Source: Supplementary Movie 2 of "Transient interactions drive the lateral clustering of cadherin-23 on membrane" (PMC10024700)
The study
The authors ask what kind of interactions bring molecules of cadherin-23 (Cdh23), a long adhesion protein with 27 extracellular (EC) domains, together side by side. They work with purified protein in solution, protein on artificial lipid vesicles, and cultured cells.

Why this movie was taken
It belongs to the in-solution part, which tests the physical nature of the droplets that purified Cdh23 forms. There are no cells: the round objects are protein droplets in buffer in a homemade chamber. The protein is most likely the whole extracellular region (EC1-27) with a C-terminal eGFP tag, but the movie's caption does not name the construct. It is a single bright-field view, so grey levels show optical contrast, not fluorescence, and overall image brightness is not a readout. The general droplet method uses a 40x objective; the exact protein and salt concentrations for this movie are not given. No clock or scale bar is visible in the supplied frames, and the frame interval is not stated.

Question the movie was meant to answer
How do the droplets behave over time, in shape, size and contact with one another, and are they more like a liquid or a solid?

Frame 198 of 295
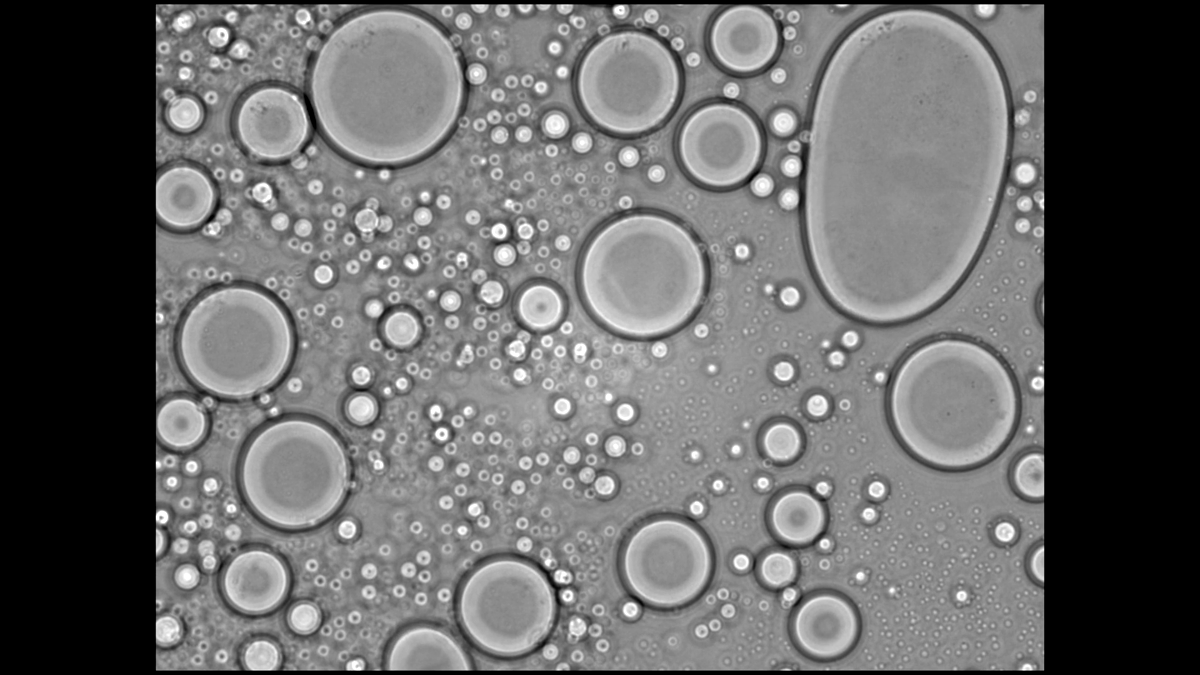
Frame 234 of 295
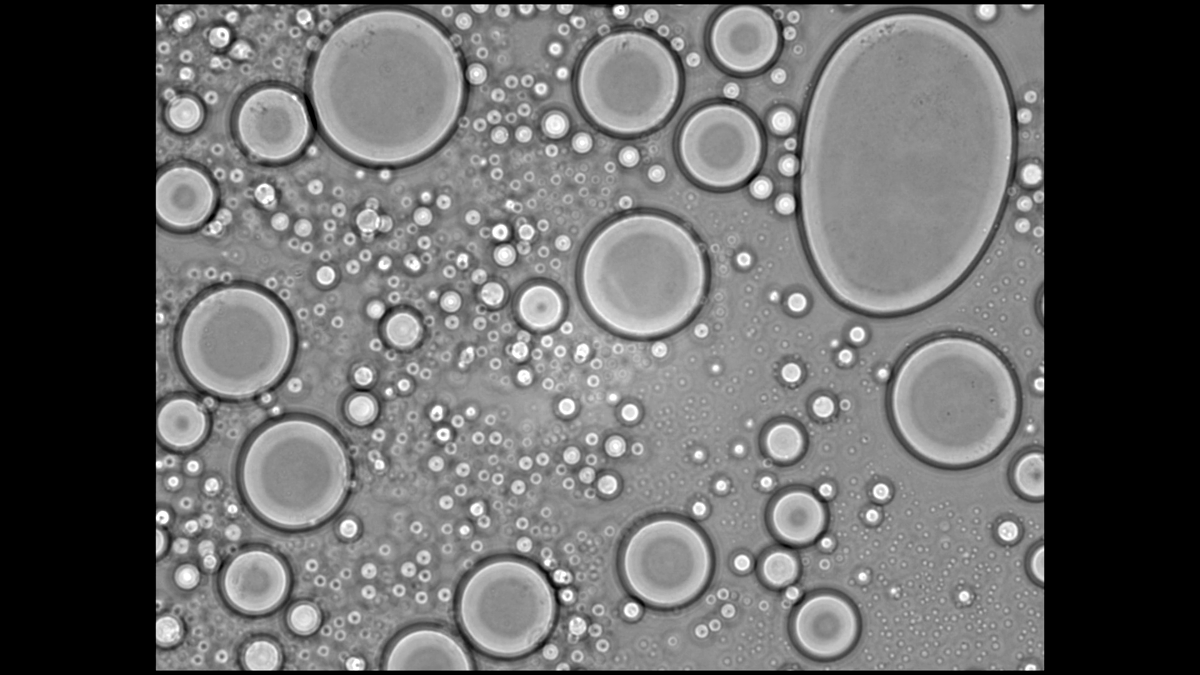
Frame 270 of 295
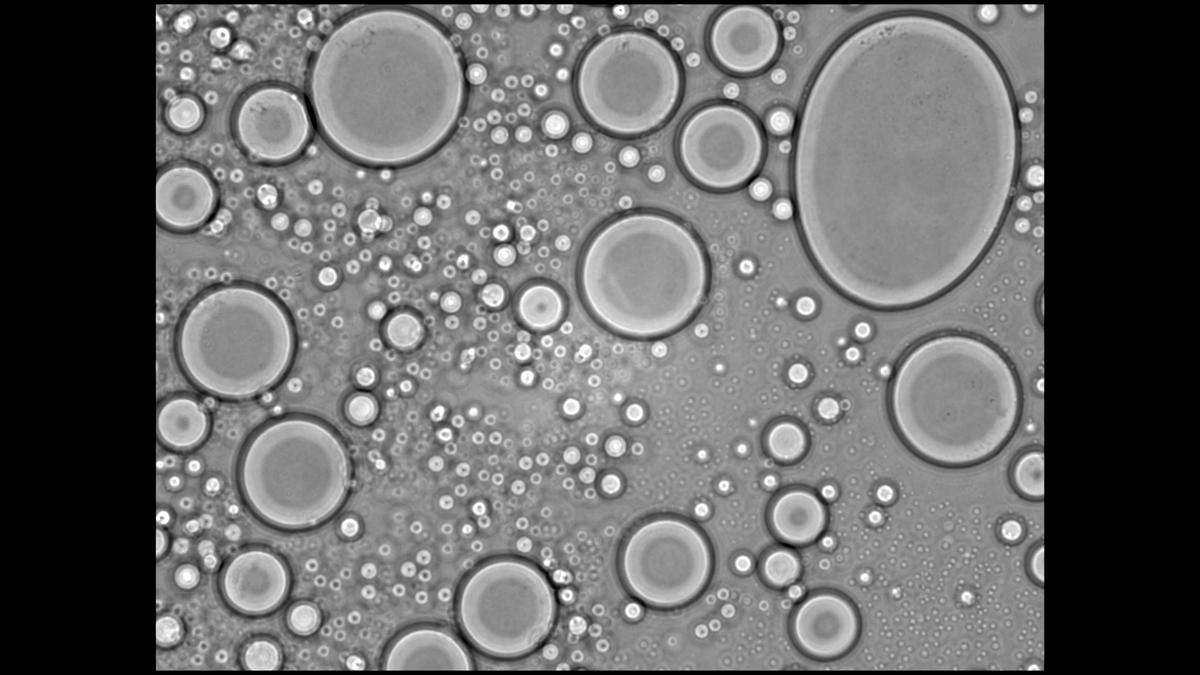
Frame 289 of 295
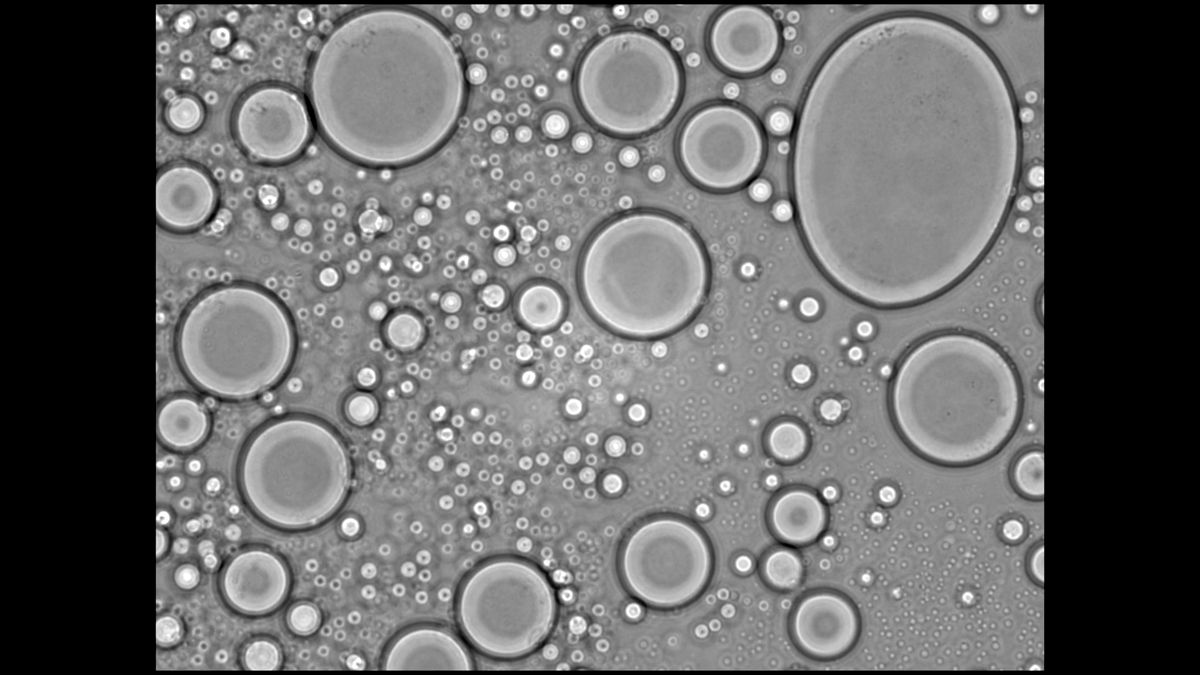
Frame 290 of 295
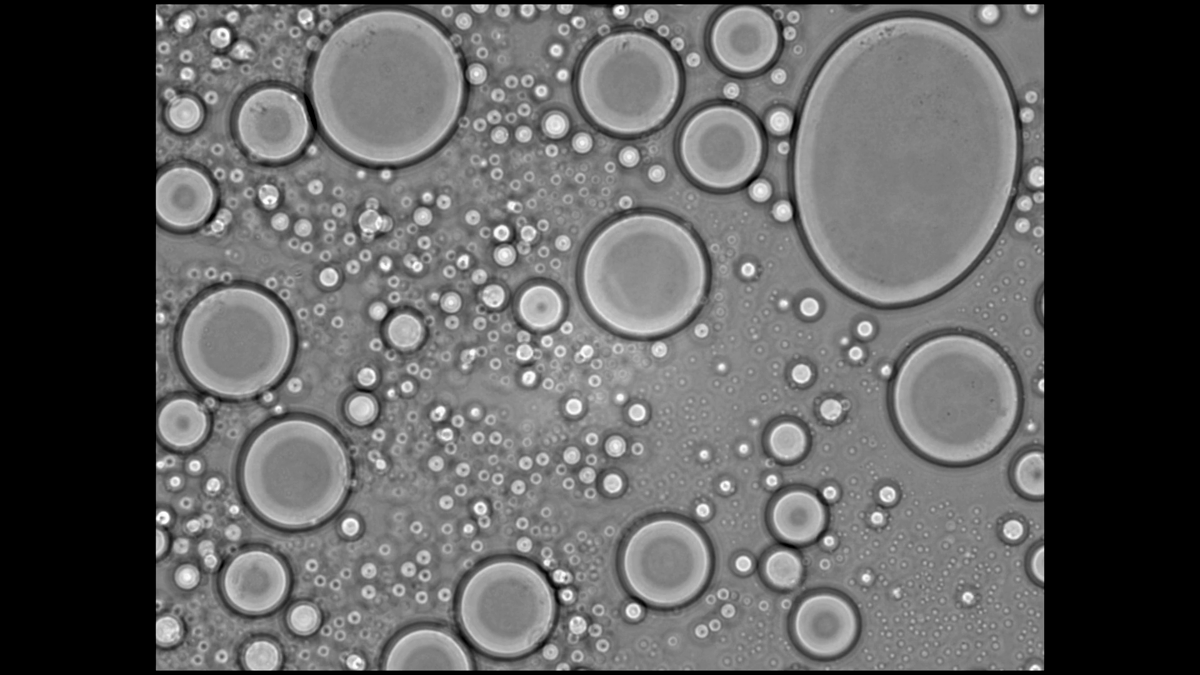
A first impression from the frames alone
The giant conserves projected area as it rounds up, so it is probably a flattened puddle rather than a free drop. Seen: between the sampled frames the giant shortens and broadens by similar fractions (about 5% each in note 7, again similar in note 8), so its outline area hardly changes. Established: a free prolate drop of constant volume, circular in cross-section, should gain only about half as much fractional width as it loses in length, and two merging spheres should lose projected area. Inference: near-constant area suits a body of nearly fixed thickness, squeezed between the chamber walls or spread on the glass. If so, simple sphere-fusion formulas would misjudge the Cdh23 liquid's viscosity and surface tension. The sheets allow only a rough measurement, so this is a lead.

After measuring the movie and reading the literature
Large cadherin-23 droplets merge like flat discs
In the one merger that can be measured in full, two large cadherin-23 protein droplets fuse and round up without losing outline area, as flattened discs of nearly fixed thickness would and free spheres would not; what flattens them was not tested.

No height data were supplied, so flatness is inferred from outline and optics, and its cause is untested. The claim covers one merger, the only one of three in this movie that lies in the frame.

Two large cadherin-23 droplets fuse near frame 131 and slowly round up. The first reader suspected that the merged giant keeps its outline area and so is flat rather than ball-like. The area part is confirmed. From frame 198 to 289 the long axis shrinks 9.9%, the short axis grows 10.7%, and area changes by -0.06%. A free prolate drop of constant volume would have lost 6.6%. Against its two parents the giant keeps area to roughly 1%, where spheres would lose 20%; this is softer because the upper parent is clipped. All eight unfused neighbours are stable to 0.8%, and an artificial shrinkage of the predicted size is read back correctly.

A dark seam at the old contact also outlasts the neck: it is still visible when the outline is already convex, as a groove in a flat face might be.

Other clues proved weaker than they looked. In 16 of 16 larger droplets the bright rim has one width and the centre is neutral grey, while 4 of 4 small ones are bright throughout. But a simple optical simulation did not separate round from flat bodies cleanly. And the rim suggests a 40 px gap, whereas the merger fits bodies of 3-17 px with rounded rims, below the 6 um the Methods state. I give no thickness. A puddle flattened by gravity would also keep area nearly constant if its surface tension is very low, so I put wall confinement at 60% and gravity at 30%. A z-stack would decide.

In Movie 1, two of two mergers lose area nearly as spheres do, the second weakly. So the test does not always answer 'flat', and flattening is not shown for Cdh23 droplets in general.

The paper uses this movie for fluidity and a 5 s fusion time compared with other proteins and does not discuss flattening. Fluidity is untouched. In a flat drop, rounding time should also depend on thickness and width (inference; confined coalescence has its own scaling laws), so this event should be compared with free droplets only cautiously. Confined fusion is known for ordinary liquids and gravity flattening for condensates. This is a new example of a known kind, of methodological interest.

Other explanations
Free sphere / prolate drop: about 2%. Predicts -6.6%, -10.9% and -20%; found -0.06%, -0.3% and -0.2 to -1.2%.

Gravity-flattened puddle on one surface: about 30% (raised). Model non-wetting puddles give a merger ratio of 0.986, 0.981, 0.976 and 0.965 for capillary lengths of 6, 8, 10 and 15 px, and for 6-8 px a height almost independent of droplet size. So constant area and a size-independent rim do not exclude gravity if tension is very low. Longer capillary lengths (25-40 px: 0.943-0.916) are disfavoured. Condensates do deform beyond their capillary length (PMC10663989).

Wetting cap on one wall: about 5%. Caps with a fixed contact angle are self-similar and should lose area; a pinned edge could hold it, but this outline moves freely. Not modelled.

Hidden volume gain (growth, absorbed droplets): about 2%. Unfused neighbours stable to 0.8%; it would have to cancel the loss frame by frame.

Segmentation, drift or focus artefact: about 1%. Shrink test, eight controls and three contours speak against it.

Rim as an optical halo unrelated to shape: not excluded, but it does not explain the area or the seam.

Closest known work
Nearest: PMC9317764 (opened in passages). Disc-shaped corn-syrup drops between two plates; rim annulus from refraction at a semicircular meniscus; cites Yokota and Okumura for the 3D-to-2D change in neck growth. Same: flat drops, bright-field rim, quasi-2D coalescence. Differs: millimetre syrup/oil drops, no protein, no area test in the passages read. Left as new: area conservation measured in one protein-condensate merger.

PMC10673007 (opened in passages): review; two-plate drops coalesce by different scaling laws. No condensates in the passages read.

PMC10663989 (opened in passages): sessile condensates flattened by gravity, used to get surface tension. Supports the gravity rival; no fusion.

PMC8514506 (opened in passages): condensate fusion and tension with optical traps in suspended droplets; no confined fusion.

PMC10044877 (opened in passages): DNA droplets between slide and coverslip, aspect ratio fitted with an exponential; no area test in the passages read.

PMC8786952 (opening only): bubbles merging in a Hele-Shaw cell.

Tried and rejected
Caliper slope (-1.31): biased, moments used. Area before about frame 150: outline clipped by the frame top. Thickness from rim width (8-10 um): withdrawn, because the merger ratio fits thinner bodies and the optical simulation was not decisive. 'Sharp size switch excludes gravity': withdrawn, because short-capillary-length puddles have size-independent height. Optical simulation: 2D slices with assumed index and aperture, rim finder erratic at some foci, so inconclusive. Calling Movie 1 droplets 'smaller': withdrawn, scale unknown. Rounding time constant drifts from 129 to 169 frames; not pursued, because frame interval is unknown. Seam contrast after frame 175 not used: the minimum then falls at the window edge. Other two fusions in Movie 2: cut by the frame edge. Origin of the '6 um' wording: one search, nothing relevant.

